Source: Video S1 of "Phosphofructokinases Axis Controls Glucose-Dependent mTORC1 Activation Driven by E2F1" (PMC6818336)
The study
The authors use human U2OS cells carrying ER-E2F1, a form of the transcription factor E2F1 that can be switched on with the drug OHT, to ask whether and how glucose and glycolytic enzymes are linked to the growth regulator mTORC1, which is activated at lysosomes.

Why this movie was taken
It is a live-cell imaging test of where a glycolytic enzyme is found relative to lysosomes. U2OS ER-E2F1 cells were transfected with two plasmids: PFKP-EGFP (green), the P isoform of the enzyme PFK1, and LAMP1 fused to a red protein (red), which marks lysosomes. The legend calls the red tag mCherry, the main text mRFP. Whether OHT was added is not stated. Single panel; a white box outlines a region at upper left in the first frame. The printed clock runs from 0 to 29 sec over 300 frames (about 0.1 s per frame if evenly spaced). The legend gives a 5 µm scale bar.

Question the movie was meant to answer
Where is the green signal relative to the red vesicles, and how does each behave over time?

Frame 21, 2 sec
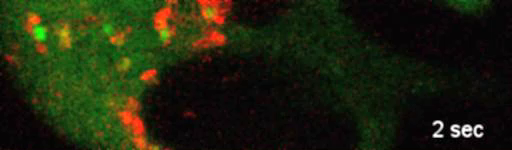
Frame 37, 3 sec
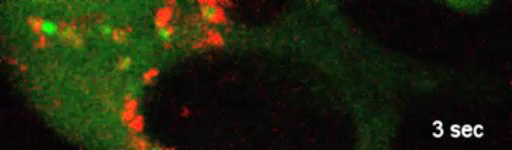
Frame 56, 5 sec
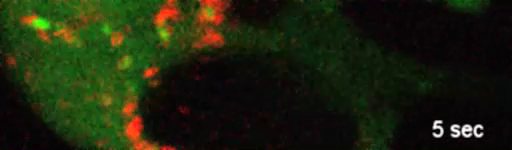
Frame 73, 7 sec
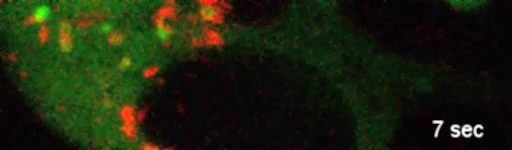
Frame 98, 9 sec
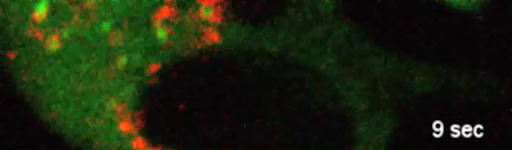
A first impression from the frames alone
A compact PFKP body releases one lysosome, pivots around another and stays with it through a reversal. Frames show: the punctum starts between two LAMP1 bodies, parts from the lower one by about 3 sec, swings around the upper one, and keeps that partner through a short outward excursion and return until both leave the field. Knowledge: soluble tetrameric PFK should exchange within milliseconds, so a bright persistent body implies an assembly, aggregate or enzyme on a carrier. Inference: it behaves like a body docked at one flexible contact point, not like enzyme coating a whole lysosome. Contact with the second lysosome does not hold, so the docking appears to discriminate between neighbouring organelles.

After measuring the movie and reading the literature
Enzyme blob moves beside lysosomes, neighbour returns
In one cell, one bright blob of a tagged sugar-burning enzyme stays next to the same moving lysosome for about seven seconds while swinging around it, as a second lysosome leaves, comes back for about a second and leaves again.

The evidence against comes first. The reader's claim that this enzyme body discriminates between lysosomes fails: the lower lysosome returns to its edge for nine consecutive frames, 55-63, then leaves again. Upper and lower lysosomes also touch or overlap around frames 39-53 and 84-97, so I cannot say which one accompanies the body out of view. In this crowded region fixed points and time-shifted paths always have a lysosome alongside too, so constant contact proves nothing. And co-movement with the upper lysosome is weak in the middle third, 0.33 at frames 20-50, when the body moves and the lysosome hardly does.

What remains is real but small: one body, one episode, one cell. Most PFKP-EGFP is diffuse; this body is bright, round and nearly free of LAMP1 at its centre. In 16 of 16 early frames it sits between two lysosomes, and the lower one parts at about frame 18. The upper one stays 11.2 ± 1.3 px away (about 0.8 µm) over frames 2-72 while its bearing from the body rotates and the body reverses direction. Their displacements correlate at about 0.7 overall. None of 600 shifted-and-rotated controls reached that, nor did any of 33 close lysosome pairs, although only 8 of those 33 pairs moved much. Against this, 1 of 123 wider pairs did, and a distant red spot correlated with the body over a shorter window. I put a physical link at about 60%.

It does not clearly repeat. Of 21 other green-red pairings in the movie, one co-moved as well, and most hardly moved. There is no second movie.

Cause is untested. An overexpression aggregate, a regulated enzyme assembly and an unlabelled membrane carrier all fit. A weak middle window suits a pivot and suits slipping past. Depth, exchange of the enzyme and an EGFP-only control cannot be examined here, and the saturated green prevents intensity measurements.

The source paper already reports the central point, barely any colocalization but co-movement, and its Fig. 5H kymograph, from this same box, shows the side-by-side traces and the reversal. Fig. S5 does not show this experiment. RNA granules docking on and travelling with lysosomes in U2OS cells are published, with a tested tether (PMC6890474). What is left as new is a geometric detail: the swing, and the neighbour that leaves and returns. The stated frame interval, 0.23 s, disagrees with the movie clock, so times follow the clock.

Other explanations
These cover two separate questions. 
What the body is: 1) overexpression aggregate or inert cargo, about 45%. For: transient transfection, clipped brightness, no EGFP-only control found. Against: nothing in the movie. 2) Regulated PFK1 assembly docked on lysosomes, as the authors propose, about 25%. For: PFKP and PFKFB3 pull down with Rag B (Fig. 5E); the authors cite PFKP among BORC interactors. Against: no perturbation in this assay. 3) EGFP in or on a LAMP1-negative carrier, about 25%. For: round, red-poor body; other green spots lie inside red cups. Against: no marker. Other: about 5%. 
Whether it is linked: 4) unlinked neighbours sharing a track or crowded space, about 35-40%. For: correlation 0.33 in frames 20-50; one red spot ~29 px away correlates 0.79 with the body; rim occupancy is not special. Against: 0 of 33 close red-red pairs co-move this well. 5) Channel delay or misregistration, under 3%: the offset rotates and persists when slow.

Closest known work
Nearest opened: PMC6818336 (source, passages and figures): co-movement of PFKP-EGFP with LAMP1 vesicles in this same box. Left as new: only the two-dimensional swing and the second lysosome's leaving and returning, in one body. 
PMC6890474 (opened, passages): in U2OS cells RNA granules contact and co-travel with LAMP1 lysosomes, with annexin A11 as tether. Same kind of behaviour; different cargo, heat shock, and a tested tether. 
PMC10778546 (opened, passages): PFK1 review; PFKL filaments look punctate, PFK-P reported on F-actin; no lysosome passage returned. 
Abstracts only: PMC10403072, PMC8892083, PMC13716000 (PFK1 glucosome assemblies; the first and third use liver-type PFK1; no lysosome docking in the abstracts); PMC9584815, PMC11749110 (aldolase and lysosomal glucose sensing; no puncta movement in the abstracts).

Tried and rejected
Rim contact as proof of docking: rejected, fixed, reversed and time-shifted paths also score 100%. L by local-peak tracker: rejected from about frame 52, it jumped onto U, so its 0.56 is invalid; the linked L track gave about 0 at the 8-frame lag. Three pairings in a check concern the bright body itself, mispaired or running past its exit, and were left out of the count of 21. Brightness or size change: not measurable, green is clipped. Late bright body as an independent repeat: rejected, identity lost out of field.

